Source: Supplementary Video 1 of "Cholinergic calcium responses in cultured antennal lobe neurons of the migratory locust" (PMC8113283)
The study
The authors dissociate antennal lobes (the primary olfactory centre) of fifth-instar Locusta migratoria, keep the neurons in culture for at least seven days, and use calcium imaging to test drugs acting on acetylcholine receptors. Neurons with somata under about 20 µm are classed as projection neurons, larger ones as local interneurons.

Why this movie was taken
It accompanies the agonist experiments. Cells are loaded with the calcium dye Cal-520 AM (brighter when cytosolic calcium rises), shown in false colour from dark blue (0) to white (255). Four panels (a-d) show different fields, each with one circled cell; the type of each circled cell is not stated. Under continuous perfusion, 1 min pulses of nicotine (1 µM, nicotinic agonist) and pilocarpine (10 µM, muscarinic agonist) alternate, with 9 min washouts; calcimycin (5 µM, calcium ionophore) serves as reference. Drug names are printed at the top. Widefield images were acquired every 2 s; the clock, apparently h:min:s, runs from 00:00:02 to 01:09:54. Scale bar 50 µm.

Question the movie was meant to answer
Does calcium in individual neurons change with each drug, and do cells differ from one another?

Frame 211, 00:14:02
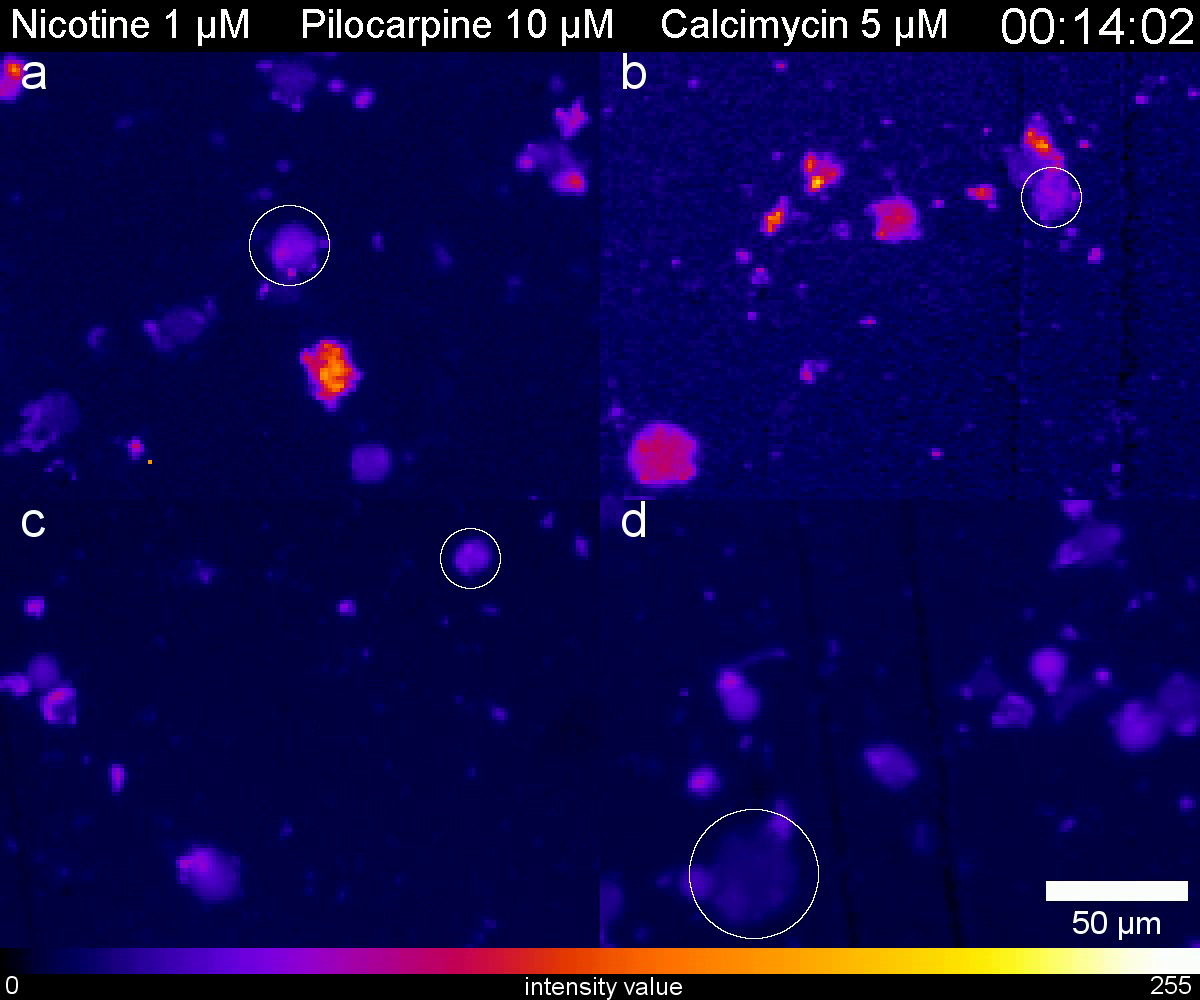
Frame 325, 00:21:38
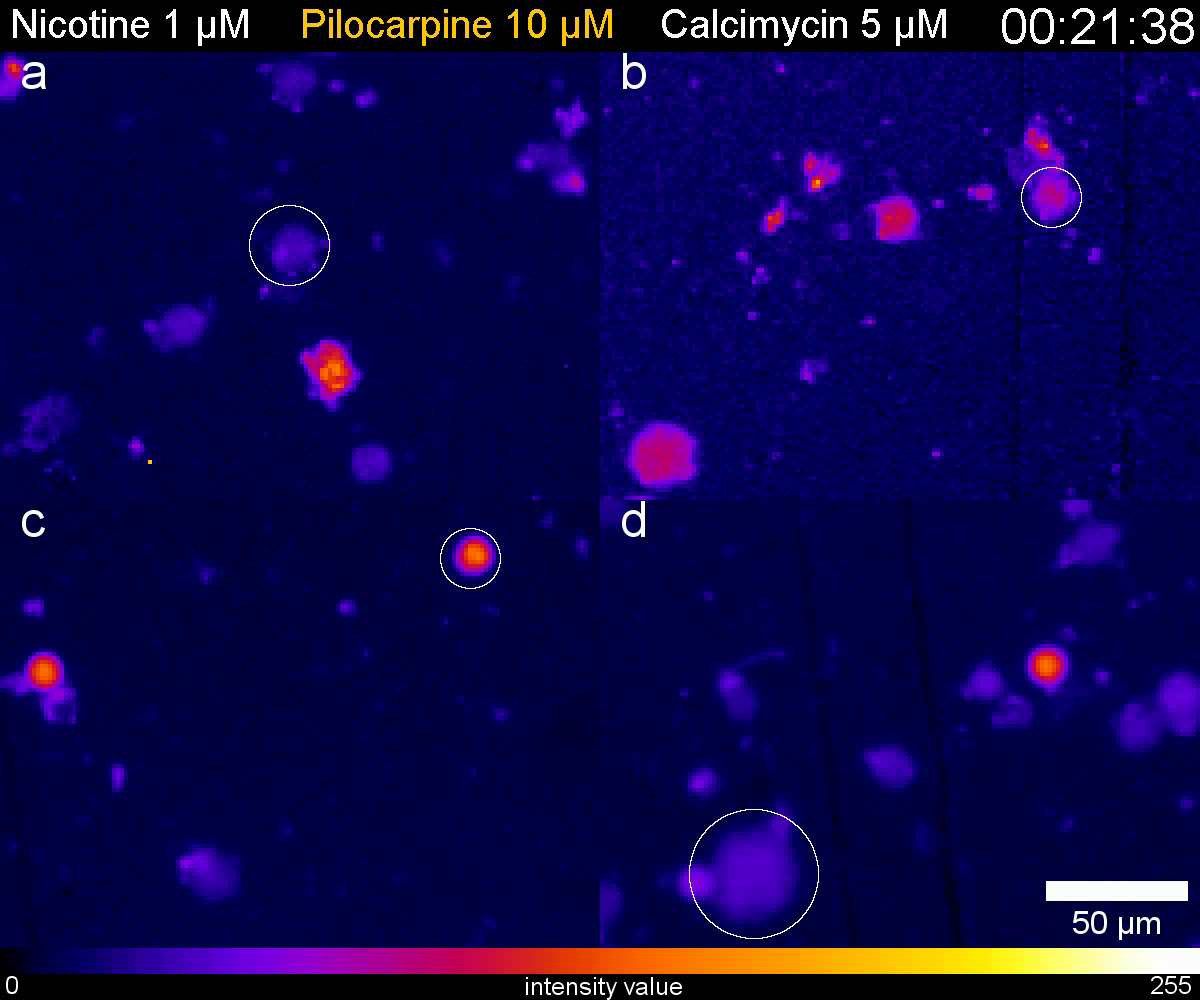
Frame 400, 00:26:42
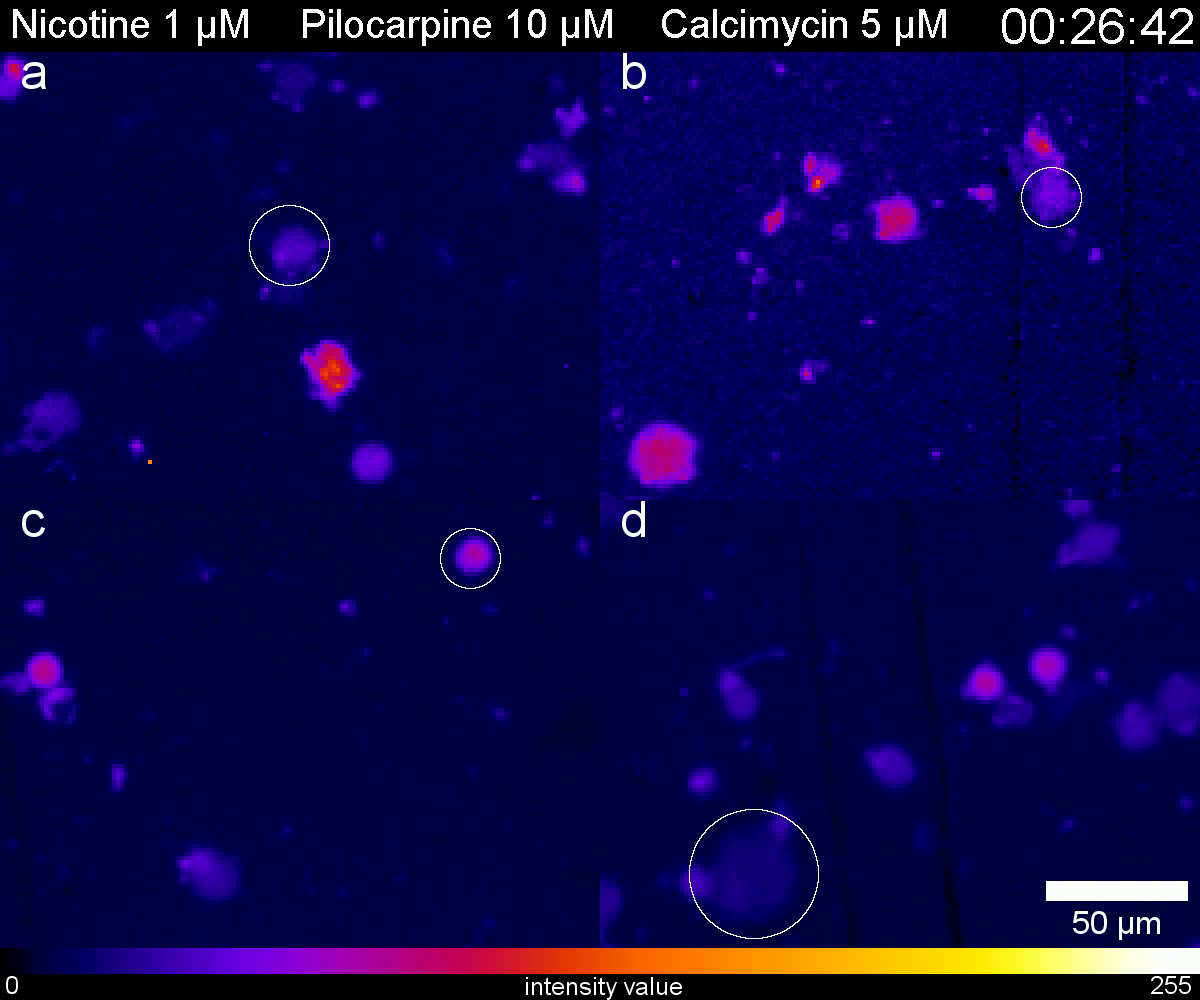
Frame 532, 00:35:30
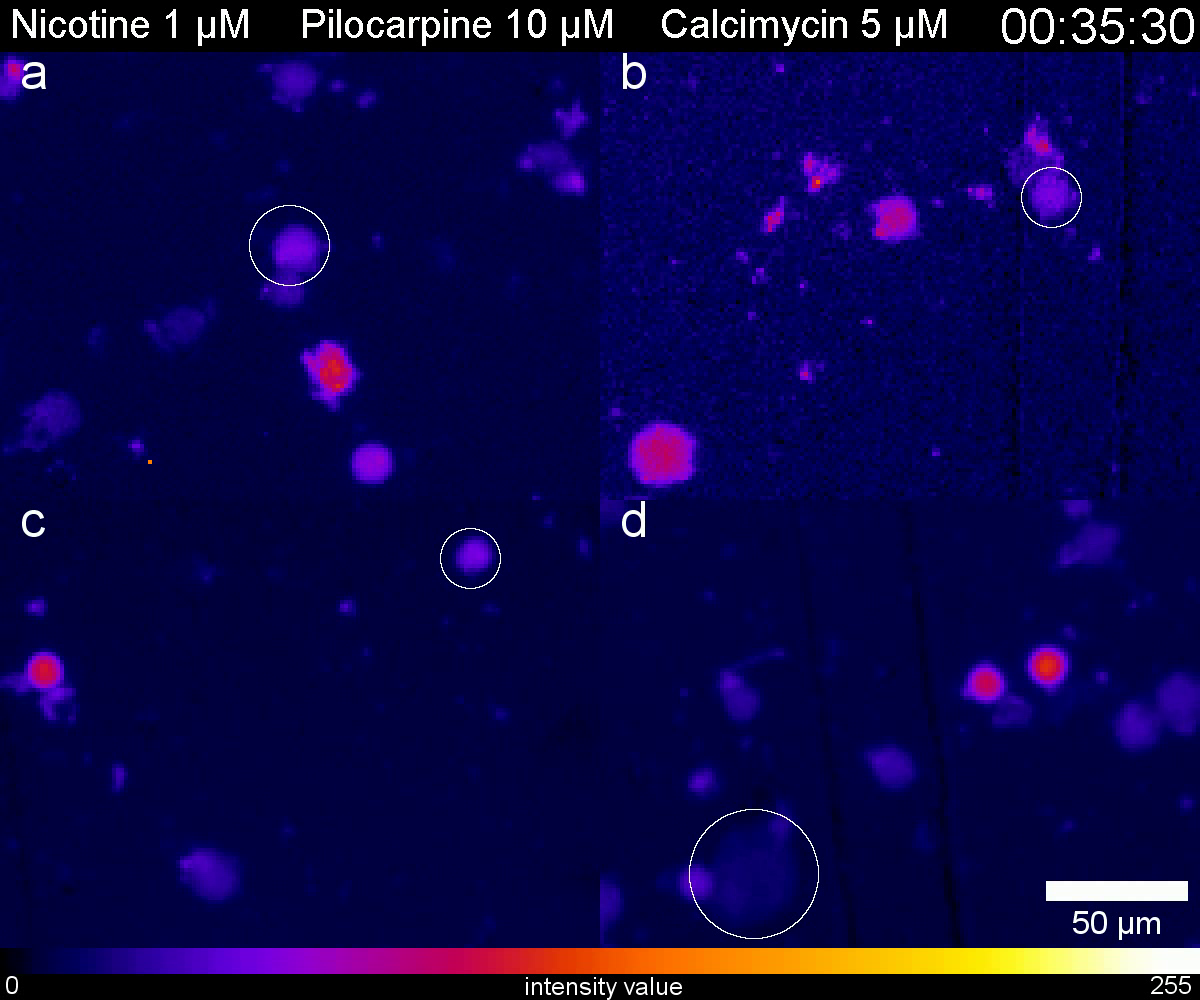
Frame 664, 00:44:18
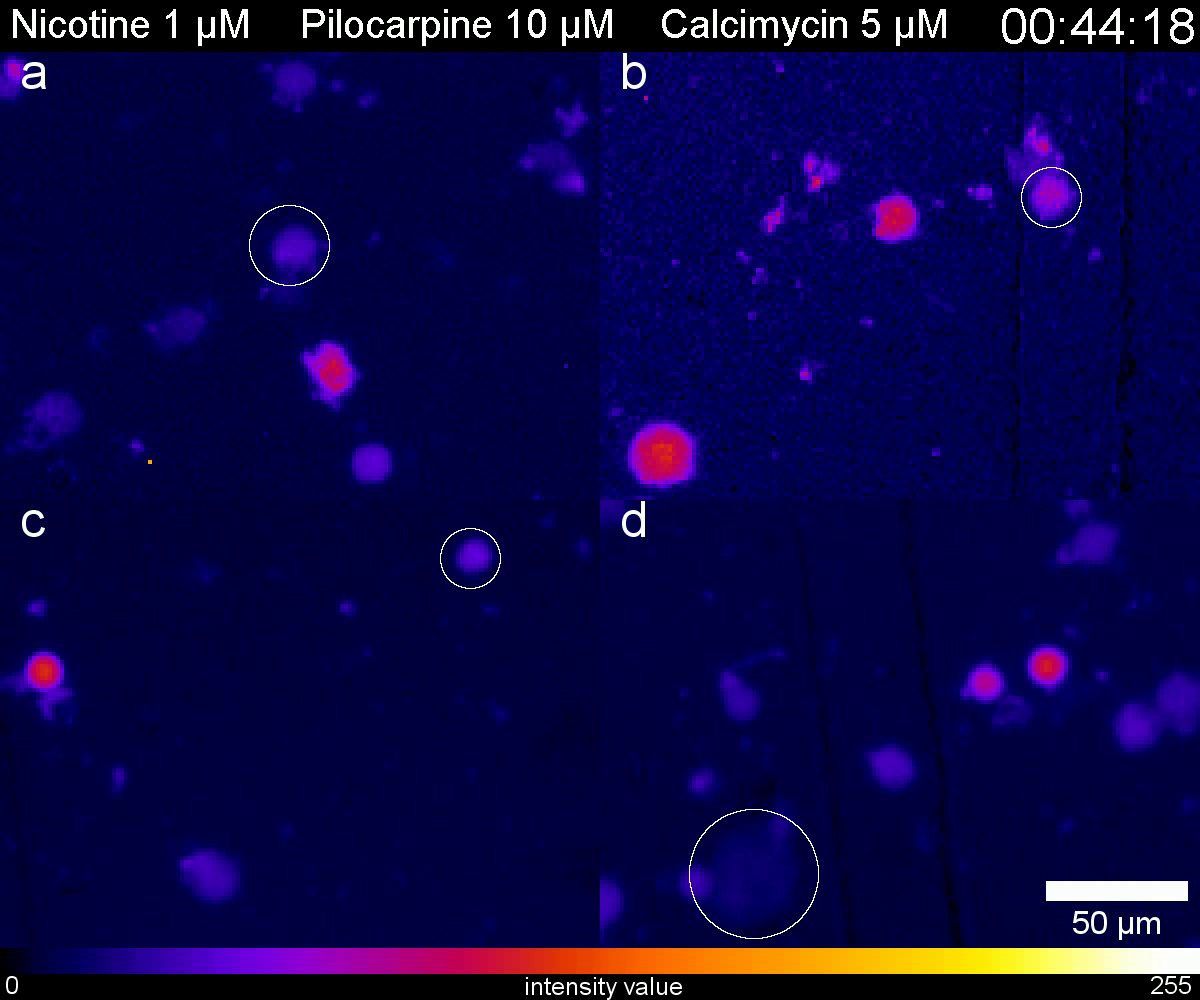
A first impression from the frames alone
Nicotine responses grow over repeated pulses in several neurons of one field. Seen: near the end of each pulse (frames 180, 479, 778), the pear-shaped, central and upper-right neurons are all brighter in the later pulses than in the first. The large soma makes its largest rise only in the third. Resting brightness of many objects falls over the hour, so dye loss would predict the opposite. Established: nicotinic receptors often desensitize with repeated agonist. Inference: shared sensitization, through raised excitability, receptor modulation after the muscarinic pulses, or better drug delivery. The notes stress growth only in the large soma.

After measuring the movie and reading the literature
Some locust neurons respond more to later nicotine
In one dish of cultured locust smell neurons, 7 of 9 cells gave a bigger calcium response to the third nicotine pulse than to the first, but in only 3 of the 9 was the increase larger than the cell's own spontaneous changes, and the cause is unknown.

The first reader saw nicotine responses growing in panel d. The count agrees in direction: the third response exceeds the first in 7 of 9 cells, including all four named. But it rises at every step in only 5 of 9, and the gain beats the cell's own spontaneous changes in 3 of 9: the large soma, the top-right cell and a cell in the right cluster. The field-level test is fragile, with p from 0.020 to 0.129 by measure, 0.164 after subtracting spontaneous change, and no support left (0.156 or more) without three cells that fail the paper's own damage limit.

The named cells differ. The central cell doubles at the second pulse and stops (31, 63, 58). The large soma dips, then jumps (15, 11, 35). The pear-shaped cell grows (41, 49, 68), yet was already active before its third pulse. The upper-right cell's rise (+36) is no more than its spontaneous rise (+33). So something changes in several cells, but shared sensitization is not shown.

The cause is untested: there is no nicotine-only series, no tracer and no viability stain. Bleaching would work the other way, and nothing drifts. Better delivery is not favoured, because onsets come no earlier and neighbours disagree over which dose was stronger. Priming by pilocarpine is not favoured as a general cause, because the pear, central and right-cluster cells show almost no pilocarpine signal, and the large soma jumped after a silent pilocarpine pulse. A silent muscarinic effect remains possible. Against my argument for nicotine-specific change, pilocarpine responses grew in 7 of 10 cells in the other panels, though only in 4 of 9 here.

Cell health matters. Pear, central and top-right reach 112-132% of their calcimycin response, where the authors exclude cells above 110% as damaged. The large soma and right cluster stay below that limit, so damage cannot be the whole account.

The paper plots the large soma as Fig 5a v, with the larger third peak visible but not discussed. Fig 4a iv shows a similar late rise to carbachol in another such neuron. Fig 6 shows enhancement in some local neurons and none on average in projection neurons, and in that protocol the first pulse tended to be larger. What is left as new is small: two projection-neuron-sized cells in this field that grow beyond spontaneous change, one of them over the damage limit. I rate this as a minor, partly known observation with an undecided cause.

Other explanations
1. Muscarinic priming by the pilocarpine pulses (20%). For: large soma had a strong P1; Fig 6 shows enhancement in some local neurons. Against: pear, central and right cluster grow with P1 of only 2, 4 and 1; after P1 = 33 the large soma's N2 did not rise, and its jump followed P2 = 0; no correlation with P1 over 19 cells (rho -0.17, p=0.48; -0.37, p=0.11). Not excluded: muscarinic action without a calcium signal. Untested: nicotine-only train.

2. Receptor run-up or priming by nicotine itself (15%). For: growth without pilocarpine calcium responses. Against: paper controls with nicotine only (15 s every 2 min) decline slightly. Untested at 20 min spacing.

3. Better delivery in later pulses (10-15%). For: no tracer; 15 of 19 cells across fields have N3 > N1. Against: in d, onsets at N1/N2/N3 are 8/16/16 s (large soma), 16/8/16 (central), 16/24/24 (pear); central says dose 2 > dose 1, large soma and edge the reverse. Not excluded, since cell state and local flow may differ.

4. Dye, focus, display or general gain (about 5%). Bleaching would shrink signals; no drift. Pilocarpine in d: P2 > P1 in 4 of 9, median ratio 0.77, p=0.30, and of the three d cells with a clear P1, two fall (33 to 0; 41 to 17) and one is unchanged (18 to 19). Against my own argument: P2 > P1 in 7 of 10 cells in a-c, median ratio 1.56, p=0.16, so a general trend there is not ruled out.

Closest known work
PMC8113283 (source, opened; nearest): same neurons and drugs. Same: nicotine responses can become larger, in some local neurons, and Fig 5a v plots one circled cell of this very movie. Differs: tested enhancement is after 15 s co-application at 2 min spacing, with average PN unchanged. Left as new: growth beyond spontaneous change in 2 PN-sized cells of panel d (right cluster, top-right; 14-15 um), in alternating pulses; whether they are PNs is by size only. It cites Campusano et al. for the opposite sign in Drosophila Kenyon cells (nicotine pulse reduces a second response 4 h later; not opened).

PMC3857818 (passages opened): brief nicotine gives calcium signals for 10-30 min in mouse hippocampal axons; not growth across repeated pulses.

PMC8471617 (passages opened): imidacloprid raises nicotine currents of cockroach alpha7 in oocytes; another drug, no nicotine train.

PMC6641838 (opening of abstract only): inhibitory muscarinic receptors in Drosophila Kenyon cells.

Ten searches found no report of growing nicotine calcium responses in insect antennal lobe neurons; only open PMC titles and abstracts were searchable.

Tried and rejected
First focus measure invalid because the scale bar was in the window; replaced. Max-pixel values for the small cell were contaminated by the circle overlay. Field-wide growth as a firm statistical result was rejected after a check: p ranges 0.020-0.438 by measure and by subset. Uniform gain as the explanation is unlikely in d, but a general trend in a-c is not ruled out. Onset times in a-c suggest the shared label is not exactly aligned to each recording, so delivery was judged within d only.

